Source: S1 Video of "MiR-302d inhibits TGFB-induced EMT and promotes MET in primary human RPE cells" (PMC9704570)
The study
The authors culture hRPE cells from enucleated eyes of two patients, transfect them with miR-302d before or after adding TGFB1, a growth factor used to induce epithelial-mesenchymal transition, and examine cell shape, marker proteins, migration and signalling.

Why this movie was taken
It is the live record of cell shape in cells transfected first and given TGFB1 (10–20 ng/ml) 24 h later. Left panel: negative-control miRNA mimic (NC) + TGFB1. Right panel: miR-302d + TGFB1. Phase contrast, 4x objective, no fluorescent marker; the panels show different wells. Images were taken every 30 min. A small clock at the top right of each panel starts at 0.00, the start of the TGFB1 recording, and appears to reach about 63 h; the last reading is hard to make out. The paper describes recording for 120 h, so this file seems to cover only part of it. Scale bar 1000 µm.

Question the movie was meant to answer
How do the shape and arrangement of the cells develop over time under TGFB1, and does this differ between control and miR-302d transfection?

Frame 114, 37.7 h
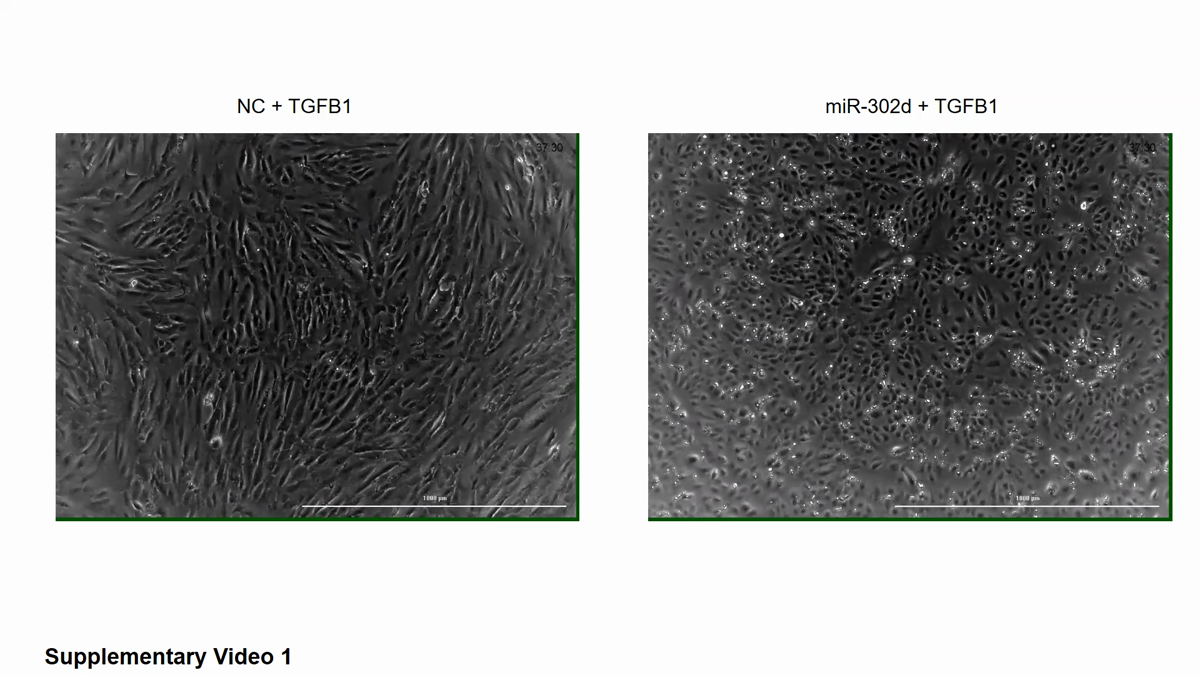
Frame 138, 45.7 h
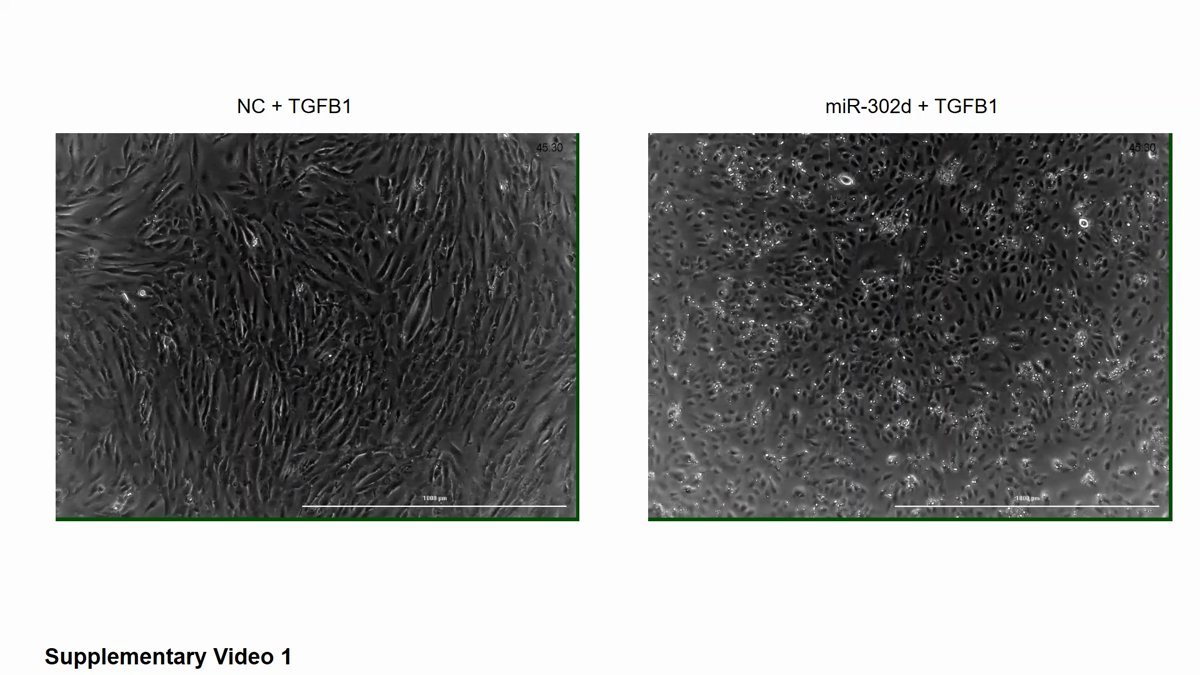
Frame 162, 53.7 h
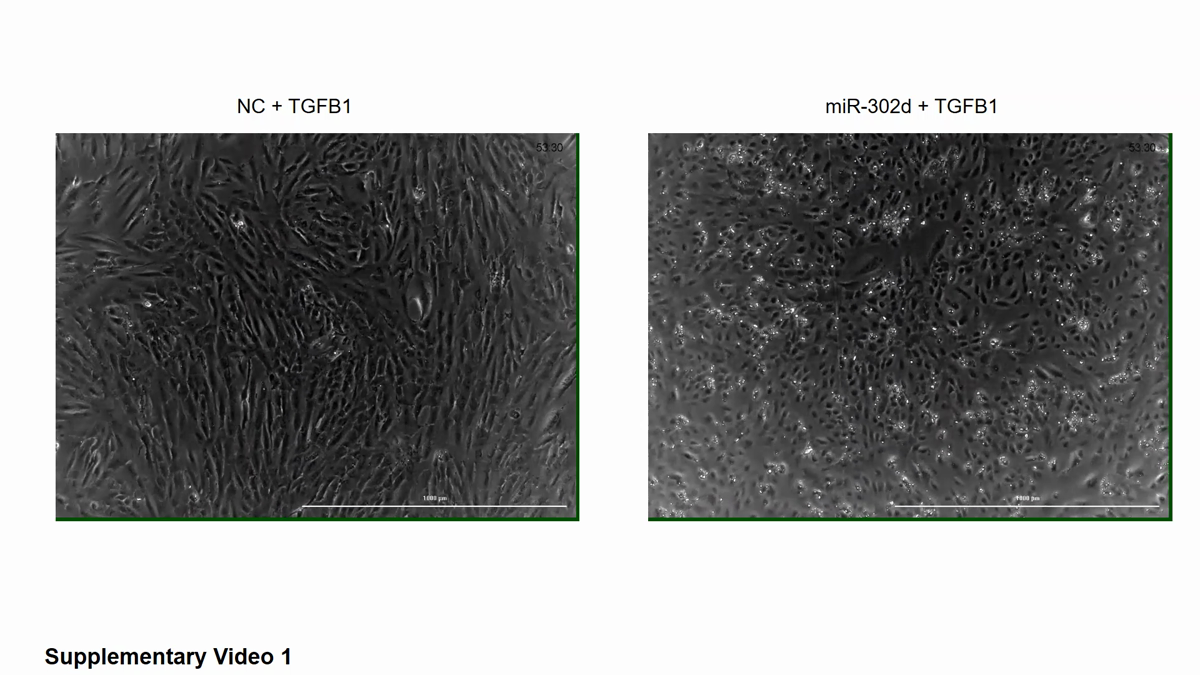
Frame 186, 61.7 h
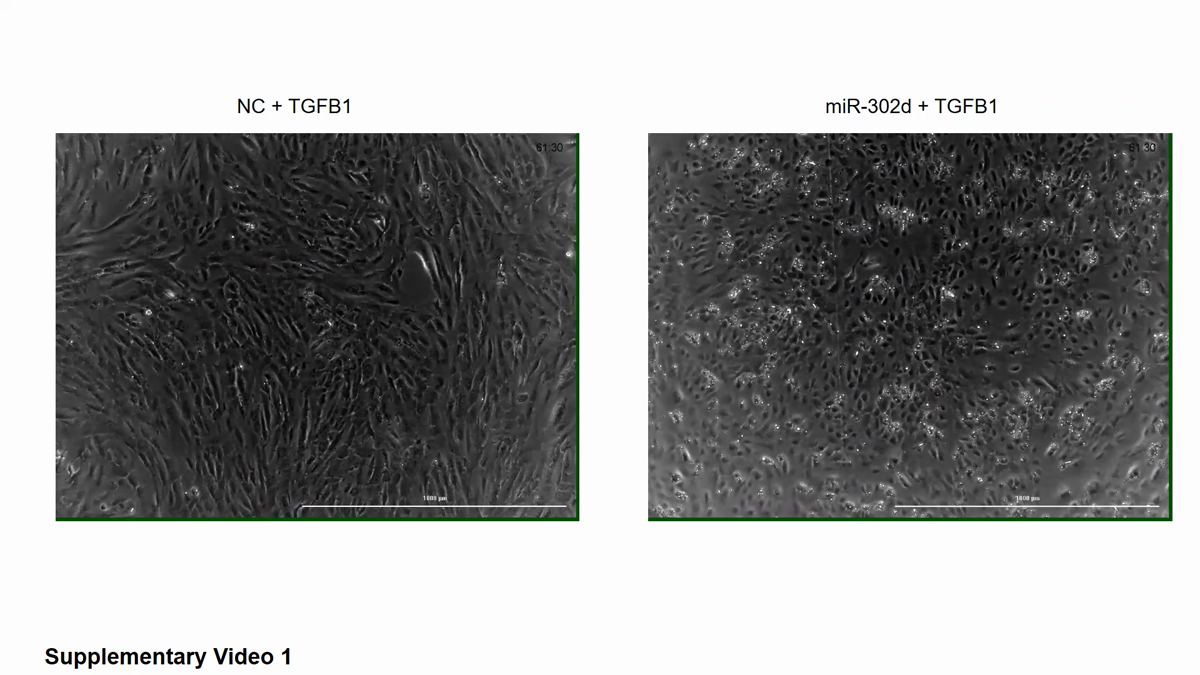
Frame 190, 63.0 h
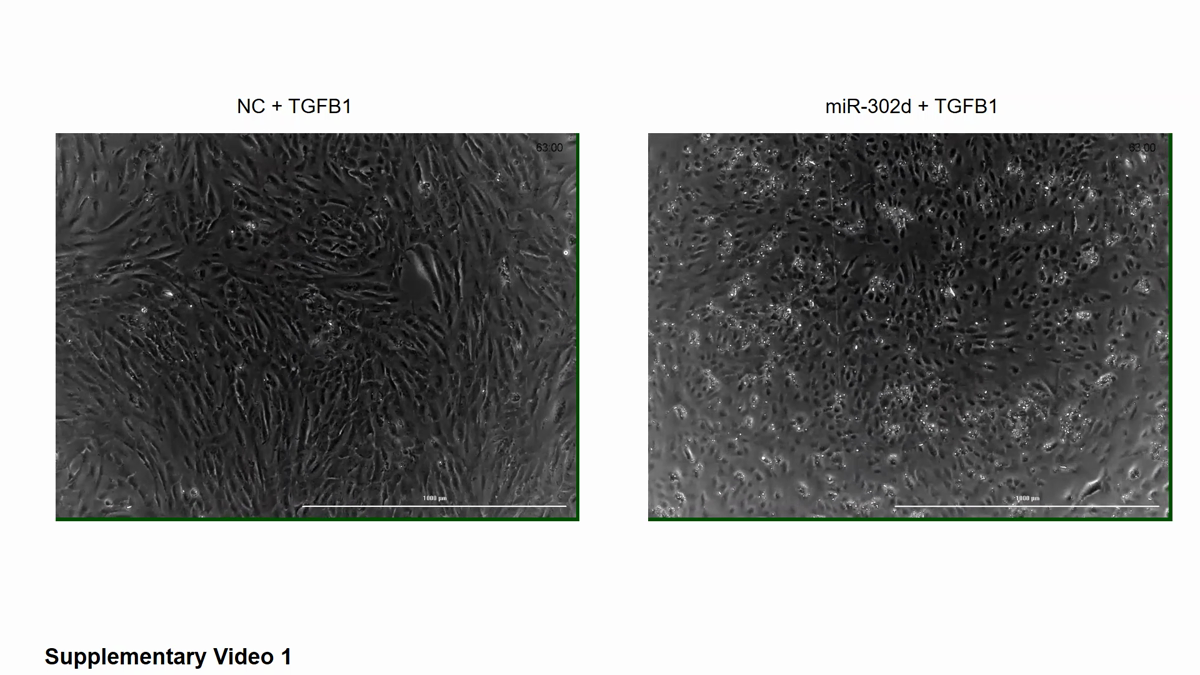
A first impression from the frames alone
A smooth, sharp-margined patch opens, fades and reopens at nearly the same place, then grows as a lens. Seen: a smooth patch with a bright concave margin appears by about 41 h, fades after about 50 h, and a second teardrop-shaped one opens from about 52 h and enlarges to 63 h, with neighbours bowed around it. A bundle of bright parallel cells marks this place long beforehand. Inference: repeated contractile parting of a tense sheet, a large flat or partly lifted cell, or a fluid-filled blister; RPE sheets can form fluid domes in culture (established), but that needs a sealed layer, which a spindle layer probably lacks. Recurrence at one site suggests a lasting mechanical weak point.

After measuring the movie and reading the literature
Two holes open beside one raised cell cord
In one crowded sheet of eye pigment cells turned spindle-shaped by a growth factor, two separate smooth, apparently cell-free gaps opened one after the other beside the same raised cord of cells: the first filled in again, and the second grew as the cord drew back from it.

This rests on two openings at one cord of cells, in one of four panels. Nothing available measures force or height, and no contractility inhibitor was used, so the cause is untested.

Retinal pigment epithelial cells given TGFB1 become spindle-shaped and, in this paper's fixed cells, gain stress fibres, smooth-muscle actin and fibronectin. In the control well a bright, lens-shaped cord is recognisable by eye from about 20-30 h. From 41 h a smooth patch opens along its right flank; two lobes merge by 43.7 h, and about 6,000 um2 remain at 49 h. At 49.3-50 h a tiny ring appears at the cord's lower left end and grows to roughly 9,000 um2 by 59 h.

The first reader was right that the openings are real, but one did not close and reopen: both are visible together, about 166 um apart. Nor does the second enlarge steadily to the end; it peaks at 61.7 h and shrinks by 63 h. The first fills with cells by 54 h.

The second hole's interior is as smooth as bare dish. Its bright upper margin moves 26 um/h against a tissue median of 3.6, and the cord above moves the same way at 14 and, further away, 9 um/h over 15 intervals. So at this hole the cord draws back and shortens. The first hole does not show this: its cord side moves only 3.7 um/h, like ordinary tissue, though its crescent is also on the cord side. The lens often looks blurred, as if raised, but the measure fluctuates.

I favour a contracting cord losing its hold on the dish (60% for the second hole, 40% that the first shares it). An opening inside one very large cell is possible, and ordinary crawling could explain the first hole. A fluid dome or a nematic defect is less likely.

A detector tuned on the second hole finds none like it in the two miR-302d panels; its few hits in the S2 control look like gaps beside single bright cells. It misses the first hole, so this is limited evidence and shows no miR-302d effect.

The source-paper passages and figures opened do not report this. Smooth muscle sheets are known to open holes by contractility and dewet (PMC10008632). In ARPE-19 cells TGF-beta2 alone gave no aggregates (PMC5515442). This is a new case of a known kind, a lead needing actin and membrane imaging with an inhibitor, across many wells.

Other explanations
(a) Opening or huge vacuole inside one large flat or tall cell: about 15%. For: hole 2 starts as a ring wholly inside one smooth lens about 170 um long. Against: it outgrows the original lens width, and hole 1 opens outside the lens, bordered by several cells. Needs membrane label; not excluded.
(b) Ordinary crawling that exposes a gap, without special tension: about 12%, and a real contender for hole 1 given its slow margins and refilling. Other smooth areas at upper left may be this. Against for hole 2: margin speed about 7 times the tissue median.
(c) Fluid-filled blister: about 8%. For: blurred lens before hole 2. Against: sharp free edges, bare-dish texture, and discontinuous TJP1 in NC+TGFB1 cells at 4 d.
(d) Nucleation at a nematic defect: about 4%. At opening the nearest defect is 440-570 um away, no closer than random points (null fraction 0.54-0.68); one at 99-157 um appears only after hole 2 is open. No independent control of the defect detector.
(e) Artefact (codec, drift, bubble): about 1%.

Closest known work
Nearest: PMC10008632 (passages opened). Smooth muscle cell sheets on flat dishes spontaneously open holes through contractility, modelled as brittle fracture then dewetting; cells retract into aggregates that partly tear off; blebbistatin suppresses it. Same: spontaneous hole, retracting aggregate, hours time scale. Differs: cell type, TGFB1, opening beside an existing cord, refilling of one hole, no inhibitor. What is left as new is the cell system and the two-in-sequence arrangement at one cord (1 case).
PMC13469578 (passages opened): model of transient or persistent holes at nematic defects, citing MDCK on soft gels; here no defect association at opening. Its experimental source PMC7614076 was not available.
PMC5515442 (passages opened): ARPE-19 form contractile foci and aggregates with TNF-alpha plus TGF-beta2, none with TGF-beta2 alone. That last result speaks against expecting this from TGF-beta alone, though cell type, isoform and readout differ; no hole dynamics in the passages read.
PMC13274700 (search abstract only): aligned fibroblast sheets contract along their director once detached.

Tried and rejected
Same-spot reopening: rejected, 166 um apart and coexisting. Steady growth to 63 h: rejected, peaks at 61.7 h. Shared fast retraction at both holes: not supported for hole 1. Nematic-defect nucleation: no association at opening. Whole-panel low-texture detection alone was not specific. A first crescent detector failed its positive control: no hit on hole 2, and its S2 miR-302d tracks lay on the scale bar (y 511), so its nulls are discarded; a revised one finds hole 2 but not hole 1. First-pass areas leak after 59 h and where hole 1 meets neighbouring slits; margin traces failed for hole 1 after 44 h and for the hole 2 lower margin before 54.7 and after 57.7 h. Drift and repeated frames ruled out.

